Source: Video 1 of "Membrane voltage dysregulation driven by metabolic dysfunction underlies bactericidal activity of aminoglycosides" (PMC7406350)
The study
The authors use live single-cell fluorescence microscopy, with sensors of calcium, voltage and ATP, together with colony counts, to study how aminoglycosides, which inhibit translation, act on Escherichia coli and what part membrane voltage plays.

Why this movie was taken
It follows individual bacteria during exposure to the aminoglycoside kanamycin (100 µg/mL); a separate movie shows untreated cells. The cells carry a plasmid expressing GCaMP6f (calcium sensor, brighter when calcium rises) fused to mScarlet (spectrally independent control). One greyscale panel is shown, with 488 nm excitation, so it should be the GCaMP6f signal. Cells lie under an agarose pad and are imaged with a 40x air objective, one image per minute for 16 h. The printed clock (HH:MM) runs from 00:00 to 15:55 over 192 frames, about 5 min per movie frame. The exact moment of drug addition is not marked. Uneven illumination, XY drift and background were corrected. No scale bar.

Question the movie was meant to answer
Under kanamycin, does the calcium signal of individual cells change over time, and if so when, in which cells and how do neighbours compare; and do the cells grow or divide?

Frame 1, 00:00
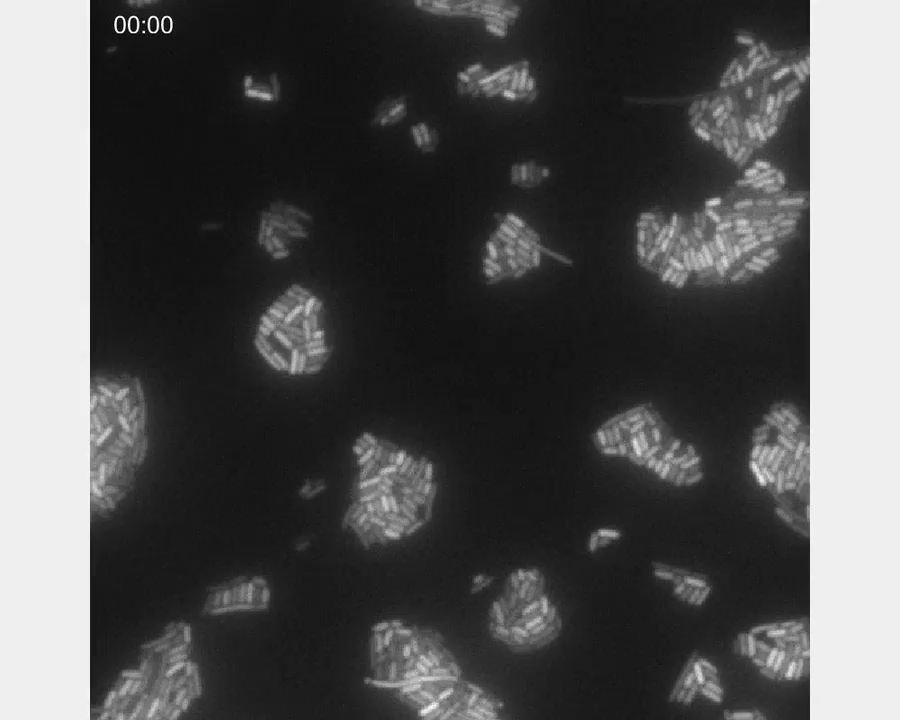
The system is a set of *E. coli* microcolonies, each probably grown from one or a few founder cells and pressed into a near-monolayer under agarose. Each rod maintains an inside-negative membrane voltage by pumping out protons, and keeps free cytosolic calcium low by active export. In other work on *E. coli*, brief voltage changes came with calcium transients, so GCaMP6f can serve as an indirect electrical readout as well as a calcium sensor. Kanamycin binds the 30S ribosomal subunit and causes mistranslation. Membrane voltage has long been thought to help drive its uptake, and the experiment asks whether the drug in turn disturbs ion balance.

At this moment the cells look intact and recently proliferative: most are short rods packed side by side, from clusters of a few cells to patches of many dozens. A few long filaments have elongated without separating, before any response this movie can show. The GCaMP6f signal is moderate and fairly even within each cell, but sisters and neighbours differ in brightness. Those differences could reflect plasmid copy number and sensor expression as much as calcium, since the mScarlet control is not shown. No cell stands out as extremely bright, so this frame is the baseline, although cells may already have met the drug.

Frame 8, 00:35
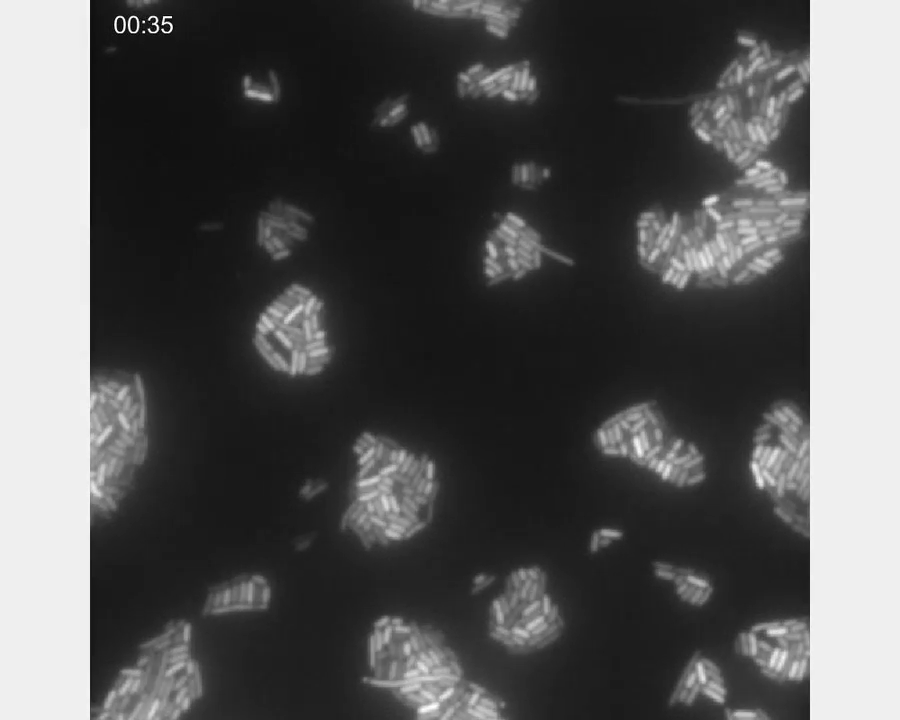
The cells are still growing, and kanamycin has not yet visibly slowed them. Their covered area rises about 5% in these 35 minutes, the same as in the untreated movie, and I can identify no division. Because growth is equally slow without the drug, the medium or temperature probably sets the pace; kanamycin may still be entering the cells, or its effect on protein synthesis may not yet show. The average sensor signal also creeps up in both movies, so it may reflect continued sensor production rather than calcium.

Calcium is near baseline in almost every cell, with one clear exception. An inner rod of the compact colony is very bright at 00:10 and back to its starting level by 00:15, while its neighbours stay unchanged. A reversible flash this fast cannot come from sensor synthesis and loss, so calcium entry, perhaps with a voltage change, is more likely, though I see it at only one time point. A touching pair at the notch of the crescent colony is bright from the first view and keeps the same lead over its colony, so high sensor content explains it as well as high calcium. There is no colony-wide response yet.

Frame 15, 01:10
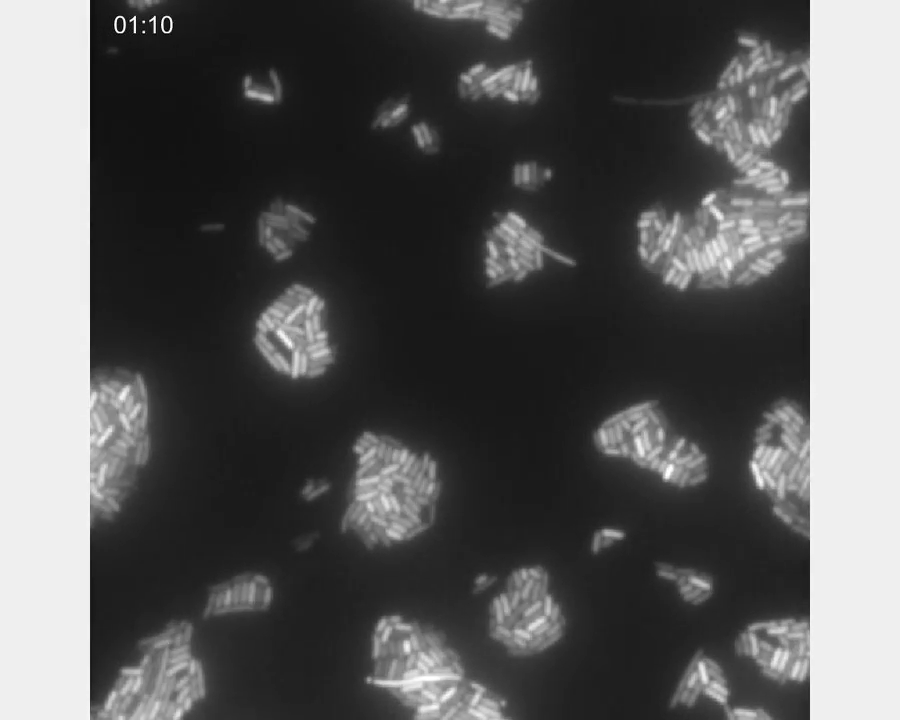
Calcium is now rising in scattered single cells, about an hour in, while most of the population holds near baseline. The inner rod of the compact colony that flashed at 00:10 flashes again at 01:10, so recovering once did not remove whatever triggers the rise. In the two-lobed colony a rod takes a slower course, brightening gradually from about 00:25 and still bright at 01:10, which could reflect a small leak or weakened export. The filament lying across the lower colony brightens along its whole length by roughly a fifth between 01:00 and 01:10, although the short rods it touches change little. One undivided cell shares a single cytoplasm and inner membrane, so calcium entry or failing export could raise the signal throughout it. The unchanged neighbours argue against a wave spreading by contact.

Colony area has grown about 9% since the start, against 11% without the drug, so the cells are still growing and any slowing is barely detectable; I can identify no divisions. The calcium disturbance therefore begins before growth stops, not after it. In other work with kanamycin at this dose, calcium signals likewise diverged before cell area did (PMC8148219).

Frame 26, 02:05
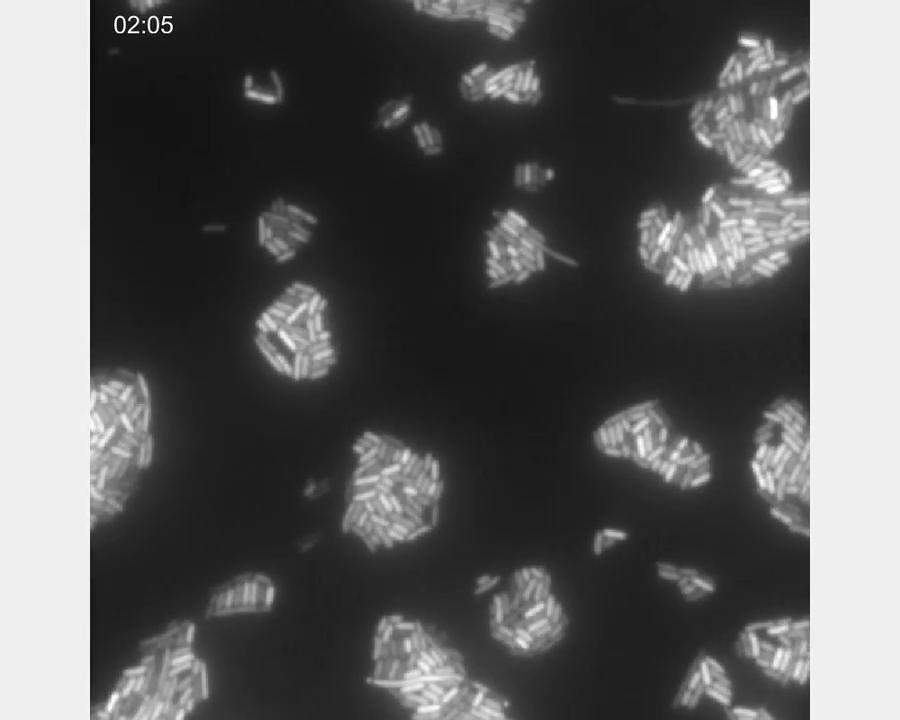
Calcium flashes are now recruiting more and more cells, one at a time, while most of the population stays near baseline at any moment. Roughly one in six of the rods I can separate has fired at least once by 02:00, against almost none at 01:00; in the untreated movie such flashes stay rare at this time. A rod at the top edge of the central lower colony is very bright at 01:45 and again at 02:00, and at its neighbours' level between. In the upper colony on the far side, a rod is bright at 01:45, dim within five minutes and bright again at 02:05, so transients repeat in the same cell, and five-minute sampling must miss others.

The rises reverse within minutes: the lower filament was already most of the way back to its earlier level by 01:15. These cells probably can still export calcium, so the rises do not yet mean permanent membrane failure. Repeated depolarization with calcium entry is a plausible cause, but voltage is not measured here.

Flashing cells are scattered among quiet neighbours, with no spreading wave. Growth now lags, with colony area up about 13% since the start against 19% without the drug, as expected if kanamycin is beginning to limit protein synthesis. I identify no divisions.

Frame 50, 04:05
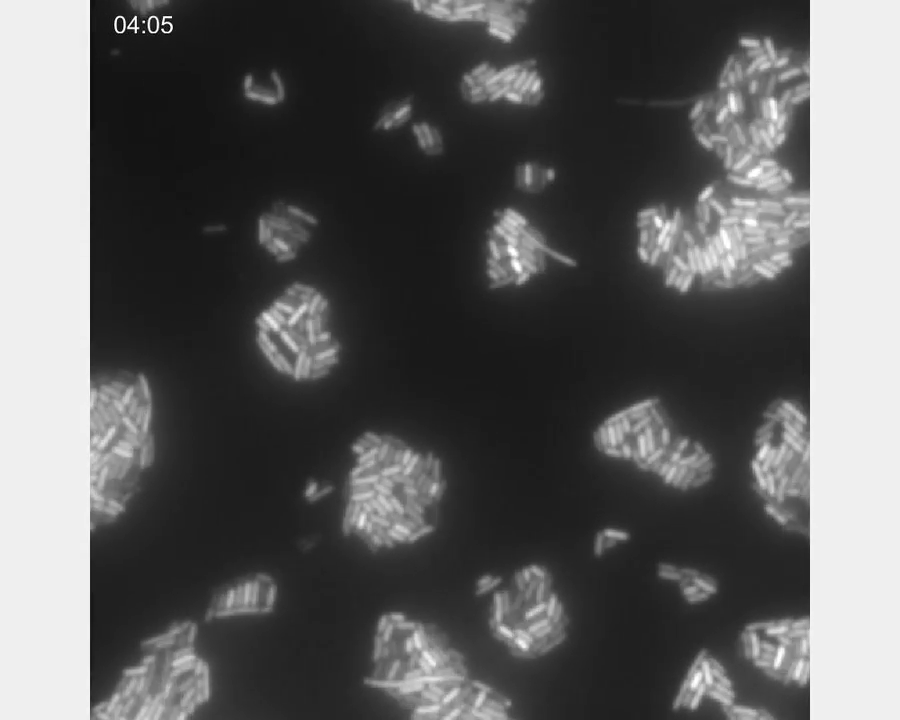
Calcium transients are now common and asynchronous, and growth comes to a stop. About half of the separable rods have fired at least once by 04:05, at up to about one rise per cell every two hours, while only about one cell in twenty is elevated at any moment. In the central lower colony the top-edge rod that fired at 01:45 fires again at 02:50 and 03:25, each time at a single view. A second rod is bright on and off from 02:40 to 03:05, and a third near the opposite edge fires at 02:50 to 02:55, then is elevated again from 03:45 and still bright at 04:05. In the small ladder-like cluster, an inner cell rises around 03:05, 03:25 and 03:45 without bringing up the whole row.

The switching between non-adjacent cells argues against a spreading signal. It suggests that each cell intermittently loses and regains calcium control, probably through transient depolarization or a temporary leak. Recovery implies that many cells still have energy for export. By 04:05, several rods in the colony bearing the short filament are bright together, perhaps by chance.

Colony area has levelled off about 17% above its start, while untreated cells have gained about 44%, so arrest under kanamycin is now clear. I identify no divisions.

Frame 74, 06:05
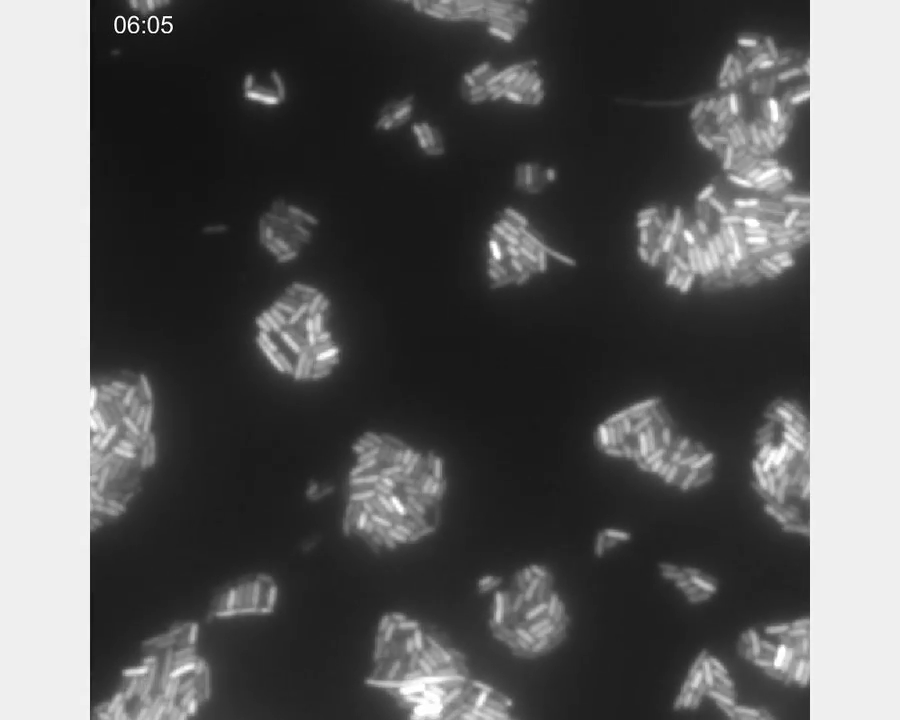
Calcium transients run at about their highest rate in the fifth to seventh hours, still beginning and ending in individual cells, though some neighbours light up together. In the lower colony, several rods beside the filament are bright at 05:25, much dimmer at 05:45 and very bright again at 06:05; the filament itself has its own pulse around 05:10 to 05:15. A group in the colony at the far edge is likewise brightest at 04:45, then partly subsides. Neighbouring sisters may share an inherited state or local conditions, or a released ion or metabolite could link them; chance and scattered light from a very bright cell also remain possible.

Elsewhere the switching looks solitary. In the colony with the short filament, an edge cell flashes at 04:10 to 04:15, returns to its neighbours' level and is bright again from 05:45 to 06:05. The base cell of the small U-shaped trio fires several times, for example at 05:00 and 05:35, while its partners stay low. The repeated recoveries suggest that many cells still have energy for calcium export. Colony area has not increased since 04:05, while untreated cells have nearly doubled theirs from the start, and I can identify no divisions. Arrested growth has not silenced ion dynamics, though this does not show that the cells can regrow.

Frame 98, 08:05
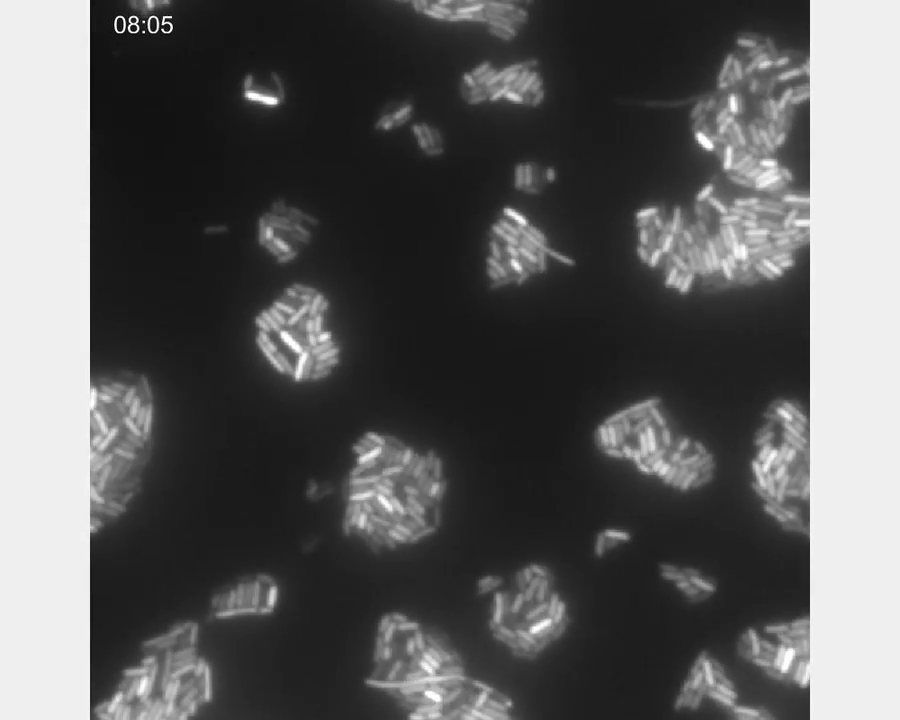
Calcium control is still failing and recovering cell by cell, but the durations now differ widely, and long elevations grow out of flickering. The edge cell in the upper far-side colony, which flashed on and off through the preceding hours, is bright from 06:45 to 07:20, dims between 07:25 and 07:35, and is bright again to 08:05. The inner rod of the compact colony, the one that flashed at 00:10, is bright over the same period apart from a dip at 07:00. A rod touching it joins at 07:10, drops out at 07:20 and returns by 07:25, which allows local coupling but could be chance. These gaps suggest bursts of closely spaced rises, or weakened export that lets each rise persist; neither proves death. By contrast, a rod in the two-lobed colony is very bright at 07:25, dim at 07:30 and very bright again at 08:00.

The lower filament peaks with the rods beside it around 06:25. It fires again along its whole length at 07:10 and is dark at 07:15, while several of those rods stay very bright until about 07:20 before subsiding. The filament and its neighbours are therefore not locked together. In the U-shaped trio, only the base cell is very bright from 07:50 to 08:05, so contact alone does not recruit neighbours. Colony outlines hold, with no divisions I can identify.

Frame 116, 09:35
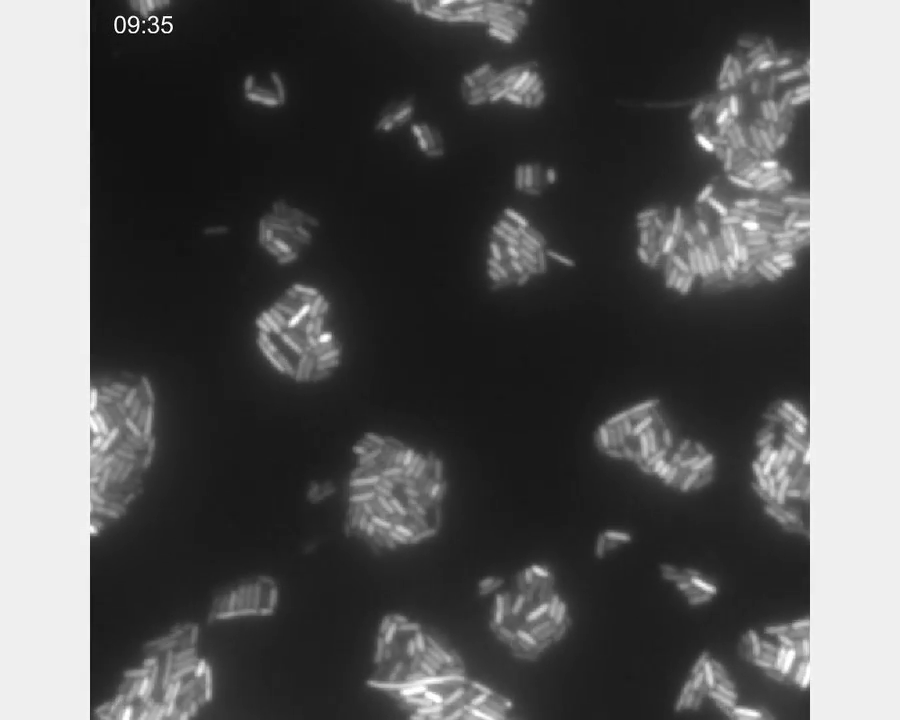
Long calcium elevations can now be seen ending, which weakens permanent leakage as their general explanation. In the compact colony, the inner rod and the rod touching it both fall to their neighbours' level between 08:35 and 08:45. The inner rod stays down, but its partner is bright again from 08:50 to 09:20, with a dip at 09:05, and off by 09:25. The shared fall leaves coupling or a common condition possible, yet the partner's solitary return shows that each cell can still set its own calcium balance. Two other rods in that colony are bright at 09:20 and 09:35.

The base cell of the U-shaped trio is bright at 08:05, fires again at 08:25, 09:00 and 09:15 to 09:20, and is dim from 09:25, while its partners change little. One recovery therefore does not prevent another transient. Several nearby rods in the crescent colony brighten around 09:05 and mostly subside by 09:35, so local grouping recurs. The edge cell in the upper far-side colony has now been bright without a gap since 07:40, so sustained failure of export or a lasting leak is possible there.

Colony outlines hold, with no divisions I can identify.

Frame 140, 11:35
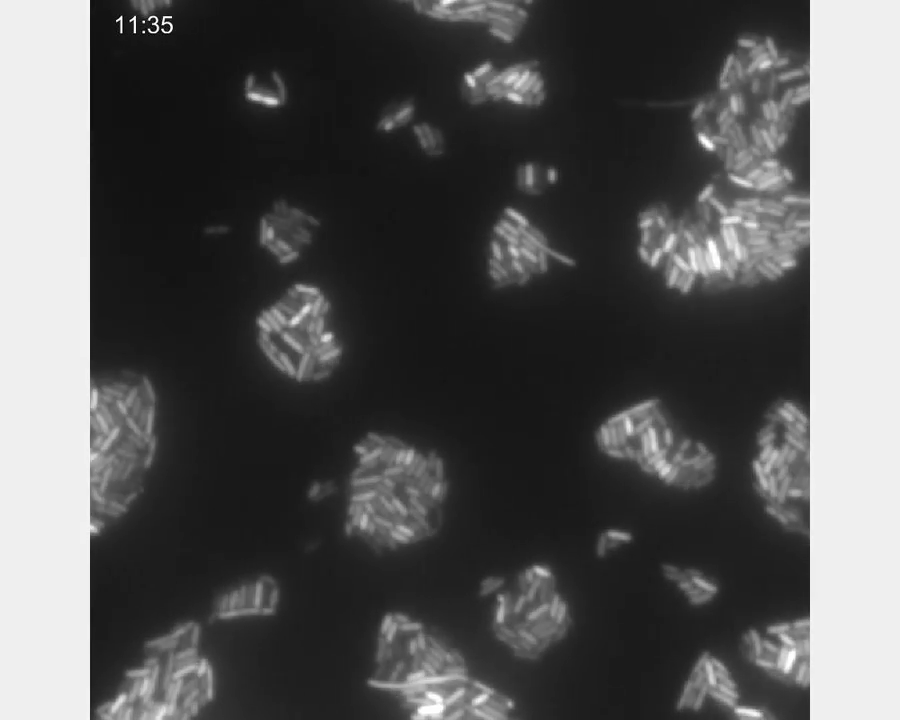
Calcium control is still failing and recovering past eleven hours, and the same cell can do both on very different timescales. In the U-shaped trio, the base cell is dim at 09:25 to 09:35, then bright at every five-minute view from 09:45 to 11:10, falls to a low level by 11:15 and brightens again, more modestly, at 11:35, while its partners stay low. Long and short elevations therefore need not mark different kinds of cell; perhaps each depends on how quickly voltage and calcium export recover.

Shorter rises continue elsewhere: an edge rod of the central lower colony is bright from 11:05 to 11:25 and back near its neighbours' level by 11:35. In the crescent colony, adjacent outer-edge rods brighten around 09:55 to 10:15 and subside, then inner rods brighten by 11:35, so local grouping recurs without a traceable wave.

The edge cell in the upper far-side colony has stayed bright at every view since 07:40, nearly four hours without a gap. Earlier it fell repeatedly to its neighbours' level between flashes, so high sensor content alone cannot explain it; a lasting leak or failed export is more likely. Colony outlines hold, with no divisions I can identify.

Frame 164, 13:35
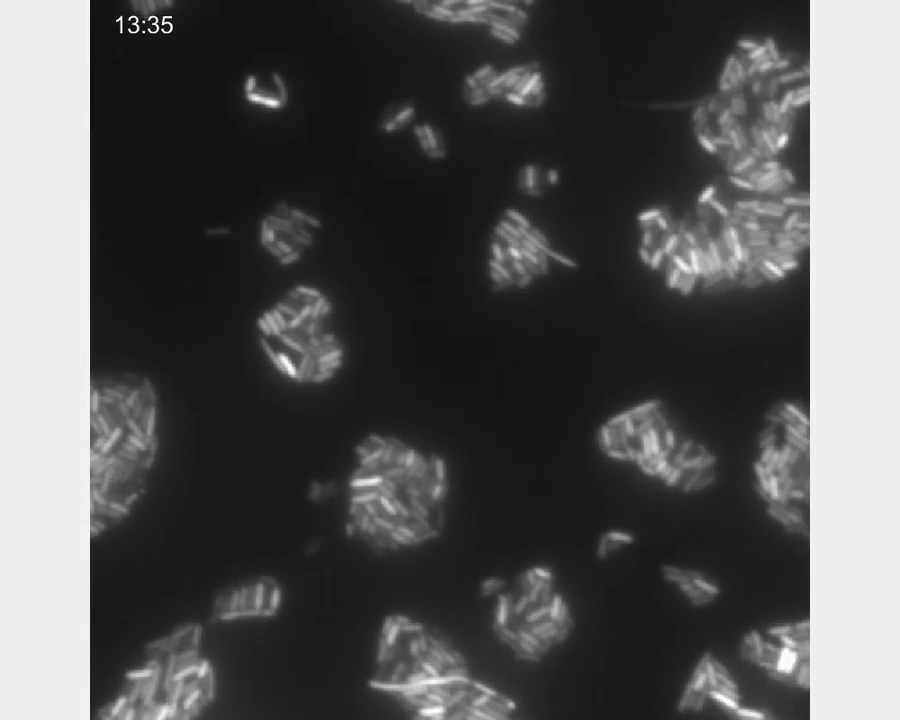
Even the longest calcium elevation followed here now recedes. The edge cell in the upper far-side colony begins to fade from about 11:30, declines smoothly over roughly an hour and a half to near its neighbours' level by 12:55, and shows no clear new flash by 13:35. This slow course differs from the on-off switching of other cells. It could mean gradual recovery of export or closing of a leak, but equally slow loss of sensor or a cell running down. The average signal across the population is also about a quarter below its level at 02:05, whereas untreated cells keep brightening; that fits little new sensor being made under kanamycin, perhaps with bleaching.

Other cells keep switching. The edge rod of the central lower colony that fired from 11:05 to 11:25 relights from 11:55 and is bright at most views to 13:35, with a complete drop at 12:25, so this long elevation is at least partly a burst of transients. In the U-shaped trio, the base cell is bright from 11:55 onward, while one partner flashes only briefly at 11:55, 12:40 and 13:35, so contact does not lock them together. In the crescent colony, inner rods brighten and dim again as a loose group, without a traceable wave.

Colony outlines hold and I can identify no divisions, so calcium control is still active in arrested cells after thirteen hours.

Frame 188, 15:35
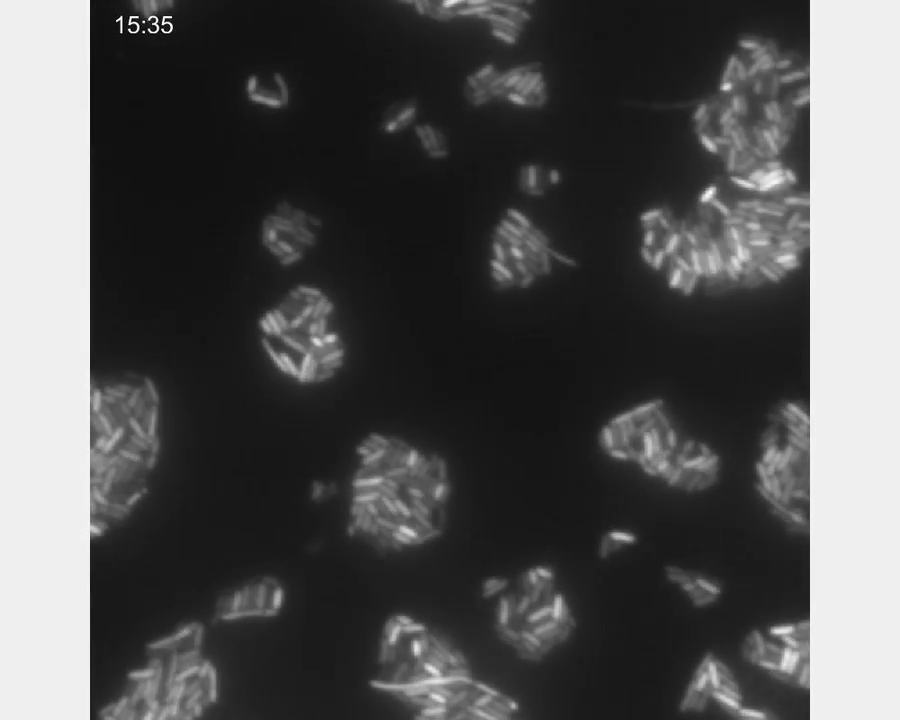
Calcium control keeps failing and recovering almost to the end of the recording, but less often: the rate of new rises has fallen to about half of its earlier maximum. The edge rod of the central lower colony, on and off since 11:55, is bright at most views until 15:25 and drops by 15:30. In the U-shaped trio, the bright base cell fades slowly, drops abruptly at 14:40, partly returns around 14:50 to 15:00 and is low by 15:05, while one partner stays bright from about 14:15 to 15:00. These recoveries suggest that some cells still have the membrane integrity and energy to export calcium; the falling rate could reflect exhaustion, adaptation or dimmer sensor.

Short rises continue: an edge rod in the colony with the short filament is bright at 14:35, low at 14:45, bright at 14:55 and low at 15:00. A rod at the notch of the crescent colony falls at 14:50 and is bright again at 15:05, 15:15 and 15:35, again without a traceable wave.

One faint isolated cell, which held a steady dim signal from the beginning, disappears completely between 13:50 and 13:55. Resting cells remain visible, so the end of a calcium rise cannot explain this; the cell probably lysed or detached. Elsewhere colony outlines hold, with no divisions I can identify, so ion dynamics outlast growth, though viability remains untested.

